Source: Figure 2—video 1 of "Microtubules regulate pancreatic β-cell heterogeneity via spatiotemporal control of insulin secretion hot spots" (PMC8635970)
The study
The authors attach whole mouse islets to a coating of human vascular extracellular matrix, film insulin release from β-cells at the attached side, and test what microtubules do in it by using drugs that remove or stabilise them.

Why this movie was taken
It is the control, with islets given only the drug solvent DMSO. Left panel: low glucose (2.8 mM). Right panel: high glucose (20 mM). The islets are from Ins-Apl mice (red nuclear marker in β-cells, not shown here). Imaging is by TIRF, which shows only a thin layer next to the glass. The grey signal is FluoZin-3, a dye outside the cells that becomes fluorescent on binding zinc; zinc is packed with insulin in granules, so a brief flash marks one release event. Each image is a projection of five frames through time, 325 ms per image, for about 8.5 min. The clock reads min:s; filming began within 2 min after dye and glucose were added, so 00:00 is not the moment of addition. Scale bar 10 µm.

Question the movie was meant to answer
How do release events compare between low and high glucose in control islets, in number, place and time?

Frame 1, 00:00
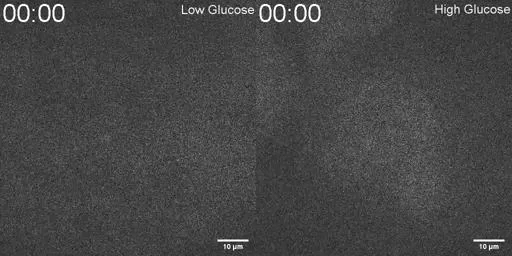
Neither islet is clearly secreting in this first image: FluoZin-3 gives only a grainy, diffuse signal at both attached faces, and one faint speck in the low-glucose islet is too close to noise to count as a release event. The β-cells here press their basal membrane against vascular matrix, standing in for the capillary wall they face in the pancreas.

From other work, β-cells convert glucose into ATP, which closes KATP channels, depolarises the membrane and opens voltage-gated calcium channels; calcium then drives docked granules to fuse through SNARE proteins. Each fusing granule spills zinc along with insulin, so the dye flashes locally and fades as zinc diffuses away. Microtubules carry granules and, in β-cells, are thought to limit how many reach release sites. With solvent alone they should be intact, so this pair sets the baseline for number, place and timing of release.

At 2.8 mM glucose, KATP channels should keep most β-cells quiet. At 20 mM, cells may still be metabolising toward threshold, or have fired before filming began. The broad hazy patches under the high-glucose islet could be zinc already released or merely uneven dye and contact with the glass; one image cannot separate these.

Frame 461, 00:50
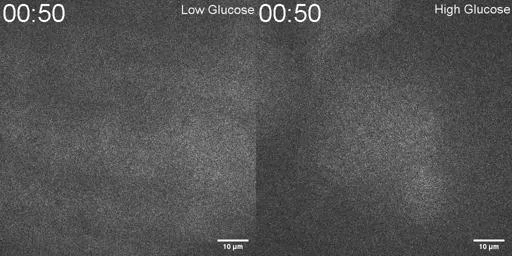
Β-cells in the high-glucose islet are already releasing insulin within seconds of the start of filming. A short FluoZin-3 streak appears at 00:06, some 35 µm across the attached face from the haze's brighter end. Compact flashes with halos several micrometres wide follow near that end at 00:11, 00:15, 00:22 and 00:30, then a pair at 00:31 about 21 µm apart, and weaker ones until 00:38. Each clears in less than a second, as expected when zinc from a fusing granule spreads through the thin basal gap. Dark round patches at 00:06 and 00:23 are probably left by image subtraction of releases in neighbouring images.

Filming began up to 2 min after glucose was added, so these cells have probably passed their metabolic lag. In the same study's calcium recording of a DMSO islet, clear calcium rises begin just under 2 min after 20 mM glucose.

The low-glucose islet makes no compact flash. Its diffuse signal rises and falls over tens of micrometres, far wider than one granule's zinc cloud, and its faint speck keeps its place like a fixed feature. The high-glucose haze keeps its outline between flashes, so uneven dye or contact is likelier than accumulated zinc.

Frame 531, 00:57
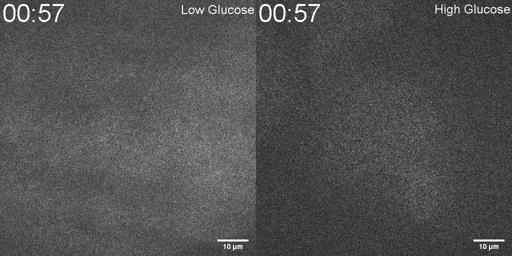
A β-cell in the high-glucose islet releases again after a lull of nearly 18 s: a FluoZin-3 flash at 00:56, absent at 00:54 and gone by 00:57. It lies within about 2 µm of the 00:22 release, so this patch of basal membrane has probably fused granules at least twice. A bright core with a halo several micrometres wide fits zinc bursting from a fusing granule and spreading through the thin gap between basal membrane and matrix. A granule is only a few hundred nanometres across, so the halo reports diffusing zinc; one granule or a few fusing nearly together could produce it.

A tiny second spot more than 25 µm away at the same moment may be a small fusion in another cell. The lull followed by a return fits calcium entering in bursts, though calcium is not measured here and sparse random fusion would also leave gaps. The haze preceded this flash and did not grow after it.

The low-glucose islet shows only broad fluctuations and still no discrete release, so the two islets already differ in this minute. Repeated use of one patch hints at a preferred site.

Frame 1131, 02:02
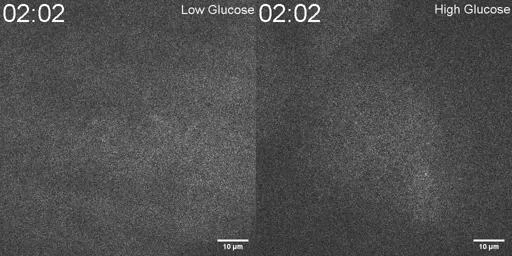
Β-cells in the high-glucose islet enter a burst of secretion, the densest so far: at least 35 FluoZin-3 flashes in this minute, against about a dozen in the first. They come from many places. Flashes at 01:00, 01:13, 01:19, 01:30, 01:32 and 01:40 lie along the familiar side, with clouds up to about 10 µm wide. Small, sharp ones at 01:04, 01:05, 01:18 and 01:26 lie well outside the haze, up to nearly 30 µm from its bright end. At 01:56 four separate spots light up together across about 20 µm, more than one β-cell width. The streak of 00:06 recurs in place at 01:09, probably zinc confined to a narrow gap between cells.

Such recruitment fits a calcium rise spreading through the islet and drawing on granules already docked, as in the rapid first phase of insulin release described in other work (PMC11770817). The haze is no brighter afterwards, so released zinc does not accumulate there.

A dark patch near these sites at 01:40 is probably left by image subtraction, perhaps marking another flash.

The low-glucose islet makes no clear release; its persistent speck and its field-wide brightening and dimming are not local secretion.

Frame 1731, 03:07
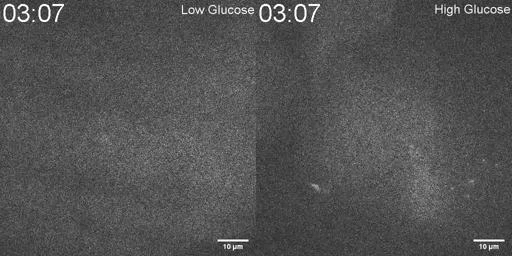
Β-cells in the high-glucose islet keep releasing over much of the attached face, but less often: about 17 FluoZin-3 flashes here, roughly half the previous minute. Large clouds at 02:06, 02:19 and 02:58 lie on the familiar side. The last is the biggest so far, about 9 µm wide at half height within a fainter halo of some 17 µm, so several granules probably fused nearly together. Smaller flashes fall outside the haze at 02:03, 02:09, 02:28 and 02:43, and beyond another edge at 02:18. At 03:07 the streak noted at 00:06 and 01:09 returns in place, with scattered tiny specks on the opposite side. The decline could mean docked granules running out or calcium falling.

A sharp-edged patch at 02:39 and 02:42, dark in the same place at 02:56, keeps one outline, unlike spreading zinc. It is probably a bright fixed structure misrendered by subtraction, and another sharp patch seen twice, at 02:55 and 02:58, may be similar.

The low-glucose islet makes its first discrete release at 02:48: a compact flash a few micrometres across, gone by 02:49, some 40 µm from the persistent speck. Basal fusion therefore occurs at 2.8 mM. Its broad brightening still comes and goes.

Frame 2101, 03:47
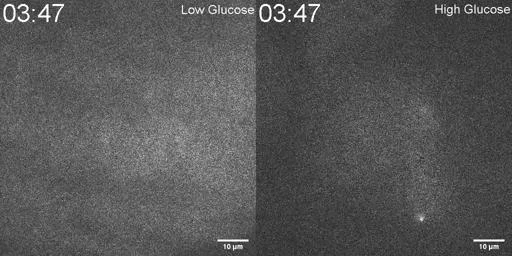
Β-cells in the low-glucose islet now release repeatedly from more than one site, so 2.8 mM is far from silent here. FluoZin-3 clouds appear near the middle of the attached face at 03:09, 03:16, 03:21 and 03:34, those of 03:21 and 03:34 within a few micrometres of each other. The 03:09 cloud is ragged and about 10 µm wide, perhaps zinc held in gaps between cells. Some 30 µm away a sharp flash at 03:15, with a weaker repeat at 03:21, falls close to the 02:48 release. Two separate cells are probably each fusing granules at favoured patches, through brief spontaneous calcium entry or calcium-independent fusion. The persistent speck stays put and still looks fixed, and the broad brightening at 03:47 is too wide for one release.

The high-glucose islet makes about seven clear flashes. A large one at 03:08 lies near the haze's bright end; others follow at 03:19, 03:30, 03:31, 03:41 and 03:47, three of them at the haze's edge or beyond it. At 03:33 the thin streak across the attached face lights again. Over this interval the two islets are about equally active, so the glucose difference seen earlier depends on when they are compared.

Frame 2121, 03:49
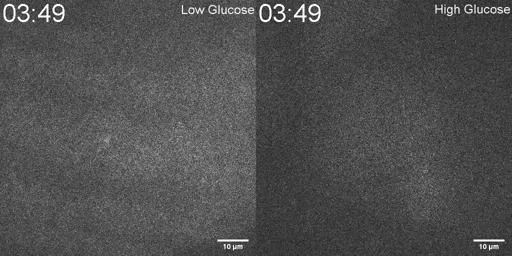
Β-cells in the high-glucose islet release in another quick run along one side of the attached face. The 03:47 FluoZin-3 flash is gone within about a second. By 03:48 two others have appeared some 15 and 23 µm away, about 10 µm apart: one compact and intense, the other weaker within a glow several micrometres wide. Both have faded by 03:49.

Three releases within about two seconds, spread over more than one β-cell width, could mean neighbouring cells driven together by a calcium rise shared through gap junctions. Chance overlap is as likely, because this islet has released often enough for close pairs to arise by accident. Dark marks beside the pair probably come from image subtraction. The fading glow fits zinc dispersing.

The low-glucose islet shows only a faint spot that comes and goes, too weak to count. Its broad brightening disappears within about a second, favouring focus or background changes over local secretion.

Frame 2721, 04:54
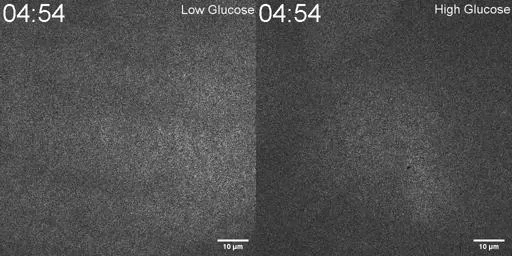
Β-cells in the high-glucose islet keep releasing at a slower pace, about ten FluoZin-3 flashes in just over a minute. The thin streak across the attached face lights at 03:50 and again, about 8 µm long, at 04:21. It has now fired at 00:06, 01:09, 03:07, 03:33, 03:50 and 04:21 along one line, so zinc is probably released repeatedly into a narrow gap, such as a cell border.

At 04:42 the largest cloud so far appears within the haze, about 11 µm wide at half height in a halo near 20 µm, wider than one β-cell. Several granules fusing nearly together, or compound fusion, could supply that much zinc. Others fall at 04:14, 04:20 and 04:52 at or beyond the haze's edge; the 04:20 site also fired at 01:04, 01:16 and 01:56. A sharp outline at 04:47, dark at 04:52, repeats the fixed shape of 02:42 and is not counted.

The low-glucose islet makes a weak, spread-out glow at 04:00 close to its 03:15 site, and a clearer one at 04:46 near the edge of the imaged area. Both vanish within a second, so weak basal release is likely. Its broad glow still fluctuates, and the speck stays put.

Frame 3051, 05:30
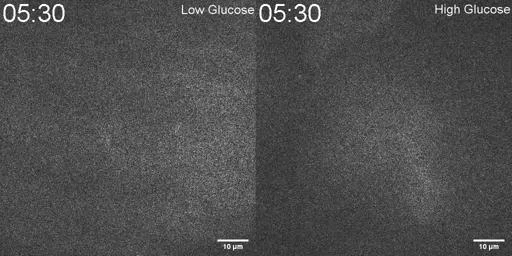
Β-cells in the high-glucose islet fall to their lowest release rate yet, with three FluoZin-3 flashes in about 35 s. A faint one at 05:15 sits at the edge of the imaged area. At 05:24 a bright core appears in a fairly round halo about 6 µm wide, outside the haze and close to sites used at 01:05 and 02:09; it is absent at 05:18 and gone by 05:30. At 05:29 a broad, weaker cloud appears in the haze's bright end and clears within a second. The round halo at 05:24 fits zinc spreading evenly under a flat basal membrane, unlike the stretched clouds at the cell-border site. Sparse, scattered fusions suggest that few granules are release-ready now, which would fit microtubule restraint, though this control cannot test it.

A faint speck beyond the opposite edge of the haze recurs in place, so it is probably a fixed feature.

The low-glucose islet releases at 05:27, close to its 04:46 site, so this basal site has probably fired twice. A faint streak at 05:30 occupies a spot already weakly visible from 05:12, too persistent for a single fusion. The broad brightening at 05:18 reverses by 05:24.

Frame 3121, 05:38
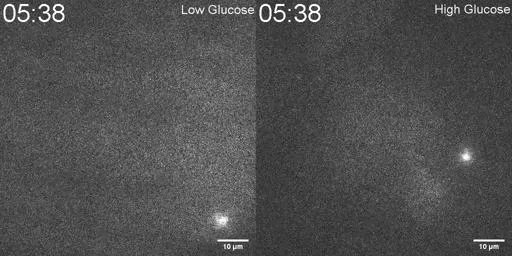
Β-cells release in both islets at almost the same moment, which must be coincidence because the islets are separate. In each, a strong FluoZin-3 flash absent at 05:37 is present at 05:38, with a bright core in a halo at least 5-6 µm wide, as expected of a zinc cloud caught soon after fusion.

The low-glucose flash is that islet's brightest so far and lies roughly 45 µm from the persistent speck and 30 µm or more from every earlier release there. Another cell has therefore probably joined in at 2.8 mM. Its strength suggests that basal release can match stimulated events in size, so glucose may act more on how often and where granules fuse, though one pair cannot show this.

The high-glucose flash lies outside the haze within about 2 µm of releases at 02:03 and 04:52. The same patch of basal membrane has probably fused granules three times over more than three minutes, as expected of a fixed release site that is refilled between events.

The low-glucose streak flickers in place, lengthening to several micrometres, then fades. Dye in a cell border shifting in focus is likelier than fusion, but weak repeated release remains possible.

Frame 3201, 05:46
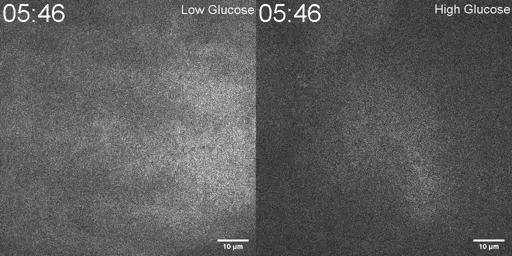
Both release events end within about a second, and neither islet follows with another clear flash up to 05:46. The two strong FluoZin-3 clouds of 05:38 are gone by 05:39, which fits one short fusion in each cell, with zinc diffusing out of the thin layer at the glass. Neither cell goes straight into a burst, so the calcium rise was probably brief or few granules were primed there; the movie cannot tell which.

The low-glucose islet brightens broadly by 05:39, but zinc from the flash is an unlikely source: the glow is strongest 20 µm or more from the release site, dips around 05:44 and returns by 05:46. Shifting focus or dye in deeper cell gaps is likelier. A short row of tiny dark marks within it at 05:46, about 23 µm from the flash site, might be subtracted traces of release in a neighbouring image, but they are too weak to count.

The high-glucose haze keeps its shape without any local flash, again separating it from individual fusions.

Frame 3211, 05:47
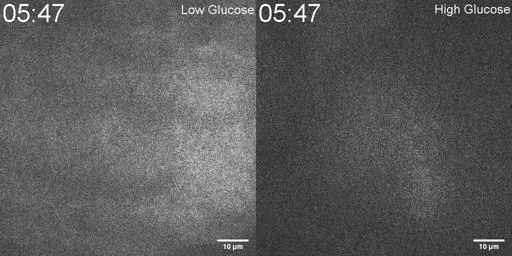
Neither islet releases visibly in this one-second step: no compact FluoZin-3 flash appears at either attached face. For the high-glucose islet, this means that even after several minutes at 20 mM its β-cells fuse granules intermittently, with quiet gaps between events. So short a gap cannot show whether calcium has fallen or few granules are ready to fuse. Its haze keeps the same outline and bright end without a flash.

In the low-glucose islet, the row of tiny dark marks has largely faded, leaving at most a weak trace, and no zinc cloud appears there. A transient mark would fit subtraction of a brief signal in a neighbouring image, but without a matching flash it still should not be counted as secretion. The broad glow persists over tens of micrometres with only slight unevenness, so it still looks like background dye or focus rather than granule fusion.

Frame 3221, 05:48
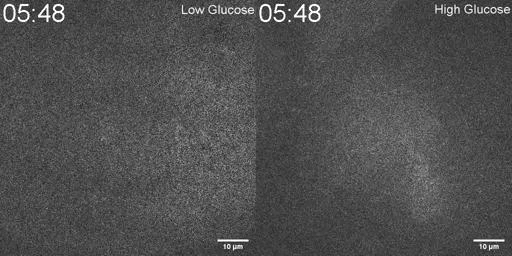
Neither islet visibly releases insulin in this second: no compact FluoZin-3 flash appears at either attached face, so the quiet spell after the paired events at 05:38 continues. That still fits sparse fusion by β-cells with few release-ready granules or a brief calcium rise, but so short a gap cannot choose between them.

In the low-glucose islet, the broad glow drops sharply across tens of micrometres, leaving only a weak remnant. Zinc from a granule should fade outward from a release site, whereas this signal falls almost everywhere together, with no centre. This again favours a shift in focus or background over secretion. The faint persistent speck is still in place, as expected of a fixed feature.

The high-glucose haze stands out slightly more but keeps its outline and bright end. Without a local flash, this slight change is no evidence of new release.

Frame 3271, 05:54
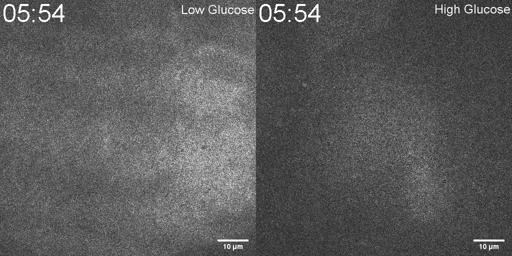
Β-cells in the high-glucose islet break the quiet spell with two releases about three seconds apart. At 05:50 an intense FluoZin-3 flash about 7 µm wide appears at the haze's edge, roughly 20 µm from its bright end, and is gone by 05:51. This spot also fired at 01:04, 01:16, 01:56 and 04:20, so it looks like a lasting release site. At 05:53 another appears about 11 µm away, within the haze, as a small core in a faint halo over 15 µm wide; it is gone by 05:54. The difference may mean zinc caught at different stages of spreading, or different amounts released. A shared calcium rise in neighbouring cells could explain the timing, but chance, or two sites in one large cell, could too. A tiny speck at the first site at 05:53 is too weak to call repeat fusion.

The low-glucose islet makes a weak flash at 05:51 about 2 µm from its 05:38 release, so that basal site has probably fused another granule. Its row of dark marks recurs in place at 05:51 and 05:53 while the broad glow rises and falls, so my earlier reading of subtracted release now looks wrong: a fixed feature with shifting focus is likelier.

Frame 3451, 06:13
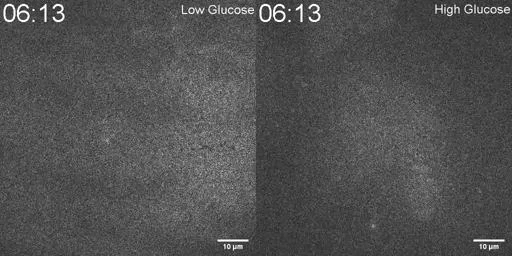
Β-cells release in both islets, and the high-glucose islet concentrates on one site. At 05:57 an intense FluoZin-3 flash about 10 µm wide fills part of the haze inside a weaker halo of nearly 20 µm, almost as large as the 04:42 cloud; it is gone within a second. At 06:09 a smaller cloud appears at the same place. Both lie within about 3 µm of the 05:53 release, so this patch has fused granules three times in 16 s. Several granules may have fused nearly together at 05:57, or zinc may be held briefly in a tight gap against the matrix. Such clustering fits the secretion hot spots described elsewhere, where docking machinery concentrates fusion (PMC10250740). A weaker flash at 05:59, beside the haze's bright end, shows that another site is still active. A tiny speck at 06:13 may be a small fusion, but is too weak to count.

The low-glucose islet releases weakly at 05:58, beside its 05:38 site, and more clearly at 05:59, some 50 µm away where it fired at 02:48 and 03:15. Its dark row strengthens in place through 06:00-06:10 and weakens by 06:13, supporting a fixed feature and shifting focus.

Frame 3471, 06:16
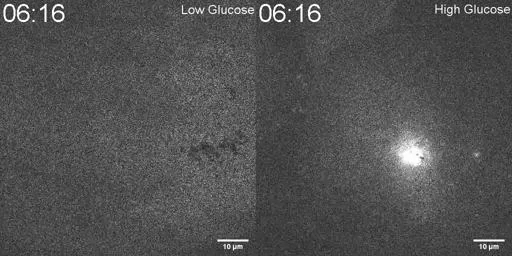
A β-cell in the high-glucose islet releases again at the same patch, about seven seconds after the 06:09 event. FluoZin-3 fluorescence is absent here at 06:15, but by 06:16 it fills a core about 10 µm wide inside a halo of some 20 µm, wider than one cell and as broad as the 04:42 cloud. Several granules fusing nearly together, or compound fusion, could supply that much zinc, though spread through the thin basal gap also enlarges the cloud. It lies within about 3 µm of the 05:53, 05:57 and 06:09 flashes, so one hot spot has now fired four times in 23 s, probably as granules are quickly resupplied to it or calcium rises anew; neither is measured.

A compact spot, new at 06:16, lies some 21 µm away and may be a small fusion in a neighbour. The speck noted at 06:13 vanished by 06:14, so a brief fusion remains possible there.

The low-glucose islet makes no discrete release in these three seconds; its dark row strengthens and weakens in place.

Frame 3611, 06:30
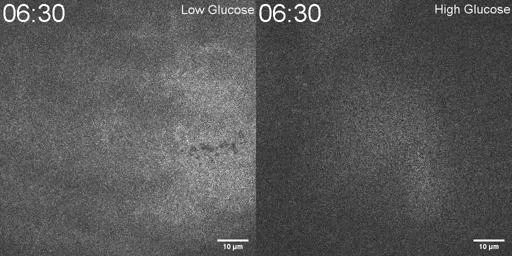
Β-cells in the low-glucose islet now make that islet's largest release. At 06:20 a FluoZin-3 cloud about 7 µm wide at half height, in a halo more than 15 µm wide, appears at the site of the 05:38 flash and is gone by 06:21. Basal secretion at 2.8 mM can thus produce clouds comparable with many stimulated ones, and this patch has now fired at 05:38, 05:51, 05:58 and 06:20. A second, weaker low-glucose flash at 06:29 lies over 30 µm away, between the dark marks.

The high-glucose cloud of 06:16 is gone by 06:17, so even a cloud wider than a cell clears within about a second and the basal gap does not hold zinc for long. The small spot some 21 µm away also disappears, which fits a brief fusion in a neighbour. The hot spot then stays silent to 06:30, but another site beyond the haze's edge releases a broad cloud about 7 µm wide at half height at 06:29.

The haze and a streak toward its bright end strengthen by 06:23, then drop by 06:25. Leftover zinc should only fade, so shifting focus or background is likelier. The low-glucose dark row changes contrast in place.

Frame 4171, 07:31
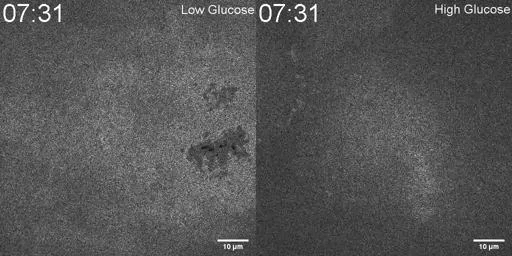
A hot spot in the high-glucose islet keeps releasing through this minute while most of the attached face is quiet. FluoZin-3 clouds appear at 06:32, 06:50 and 07:09 within about 3 µm of the 06:16 site. The 06:50 cloud is about 11 µm wide at half height, equal to the largest so far, and is gone by 06:51. Repeated large clouds from one patch suggest several granules fusing together there. At 07:11 an intense flash under 2 µm wide lies some 4 µm from the hot spot; its small size fits little cargo, or zinc caught before it spreads. A mottled, sharp-edged patch at 07:15 does not look like spreading zinc. Faint specks beyond the opposite edge recur and are too persistent for single fusions.

The low-glucose islet makes one weak flash, at 07:10, near its 06:20 site. Its dark row grows by 06:51 into a ragged patch about 20 µm wide, and a second patch some 16 µm away appears by 06:41. Growth with sharp edges means my fixed-feature reading is incomplete. Basal membrane may be pressing closer to the matrix and squeezing out dye, while focus drift or subtraction of an earlier bright area remains possible. Lost signal is not secretion.

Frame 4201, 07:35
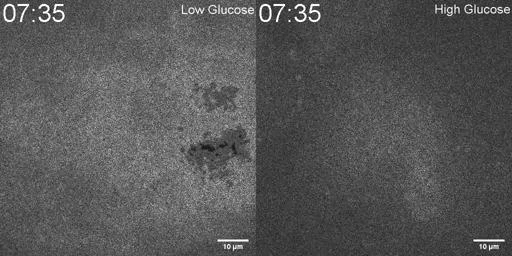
Neither islet shows a discrete release over these four seconds: no compact FluoZin-3 flash appears at either attached face. The high-glucose β-cells are in another quiet gap, as expected if few granules fuse at any moment. Their haze dims by 07:35 without changing outline, and the specks beyond its opposite edge flicker in place, so neither counts as secretion.

In the low-glucose islet, both dark patches shrink together by 07:32, stay small at 07:33, then regrow along much the same outlines by 07:35. A β-cell can move its membrane within seconds, but synchronous reversal in patches some 16 µm apart points to a shared cause. That weakens my suggestion that basal membrane is steadily squeezing out dye. The patch interiors are also smoother than the surrounding noise, so the detector is probably saturating there before subtraction, though whole-islet movement remains possible. If so, releases inside these patches could be hidden, and low-glucose counts there would be too low.

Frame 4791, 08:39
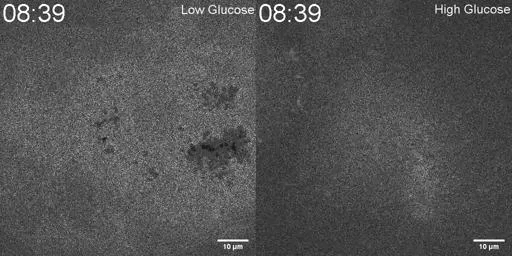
A β-cell in the high-glucose islet is still releasing late in the movie, almost only at the hot spot. FluoZin-3 flashes at 07:48 and 08:07 lie within about 3 µm of the clouds from 05:53 to 07:09; the second has a core about 6 µm wide in a halo roughly twice that. Both clear within a second, so this patch has fired nine times in just over two minutes, probably because its release-ready pool is refilled. Weak mottled patches at 07:38 and 08:23 are doubtful, and the last at least looks unlike spreading zinc.

The low-glucose islet makes no clear discrete release. New dark marks appear almost 40 µm from the large patch by 07:56-08:17, while both patches enlarge when the glow is bright. That fits a background slowly reaching saturation in more places, though membrane contact remains possible.

Across the movie I count about 105 clear releases at high glucose against 16 at low, in roughly a third of its images. High-glucose release peaked at 36 in the second minute and fell to four to eight a minute after the fourth, with a single one after eight minutes. Glucose thus probably recruits more sites and repeats, but this is one islet each, and dark patches may hide some low-glucose releases.

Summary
Β-cells metabolise glucose to ATP, which closes KATP channels, depolarises the membrane and lets calcium in to trigger fusion of docked insulin granules. Here FluoZin-3 reports the zinc freed with insulin where β-cells rest on vascular matrix. Neither islet was clearly secreting at 00:00. At 20 mM glucose, release began by 00:06-00:11 and rose to a burst between about 01:00 and 02:00, spread over many sites inside and outside the haze (01:04, 01:18, 01:56). It then declined. After 05:50 most releases came from one patch about 5 µm across, which fired nine times from 05:53 to 08:07. The largest clouds (04:42, 06:50) were about 11 µm wide at half height, yet every flash cleared in less than about a second. At 2.8 mM, release was seen first at 02:48, then in small groups at three or four places (03:09-03:34, 05:38-06:29), with a large cloud at 06:20. Haze and broad glow did not track release, so neither measures secretion. Microtubules, presumably intact in DMSO, may keep release sparse, but this control alone cannot test that.

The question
Largely answered for this pair. Number: with one brightness cutoff, and about a third of all images examined, the high-glucose islet made about 105 clear releases against 16 at low glucose; a stricter cutoff widens the difference. Time: high-glucose counts per minute were 14, 36, 16, 13, 7, 8, 7 and 4, then one in the last 40 s, an early peak and decline that resembles first-phase secretion (PMC11770817). The study's calcium recording of a DMSO islet shows clear calcium rises just under 2 min after glucose, which fits release early in filming. Low-glucose releases had no such peak, and from 03:09 to 03:47 the two islets were about equally active. Place: high-glucose releases reused sites, including the late hot spot, an edge site (01:04, 01:16, 01:56, 04:20, 05:50) and a narrow streak (00:06 to 04:21); low-glucose sites also repeated (05:38, 05:51, 05:58, 06:20). One islet per condition, brief flashes falling between examined images, and a brighter, probably saturating low-glucose background (dark patches after 06:30) limit the comparison.

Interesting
1. Late release at high glucose narrowed to one hot spot (05:53-08:07). Other work places fusion at fixed sites with concentrated docking machinery (PMC10250740), and reports that microtubules limit both the number of active hot spots and the granules released at each (PMC9305484). In the study's companion movie without microtubules, the same count gave about 350 releases at high glucose and 8 at low. Confidence is high that the site recurs, low on why it outlasts others. Imaging granules and microtubules together with FluoZin-3 would show whether it is better supplied.

2. Zinc clouds ranged from under 2 µm (07:11) to about 11 µm at half height within a halo near 20 µm (04:42, 06:16, 06:50). Large clouds could mean several granules fusing together, or compound fusion. The range is clear, but the cause is uncertain because capture time and gap geometry also change cloud size. Faster imaging with a granule-cargo or membrane-fusion reporter would separate these.

3. Close runs of release (01:56, 03:47-03:48, 05:50-05:57) look like coupled cells, but flashes coincided no more often than expected by chance at this islet's changing rate. Gap-junction coupling is therefore not needed to explain them. Calcium imaging with FluoZin-3 and connexin-36 loss would test it.

4. Low-glucose flashes at 05:38 and 06:20 resembled many high-glucose ones in size and brightness. Glucose may therefore change how often and where granules fuse more than zinc released per event. Confidence is low to moderate. Calibrated, unsaturated intensities from many islets, with calcium channels blocked in some, would test this.

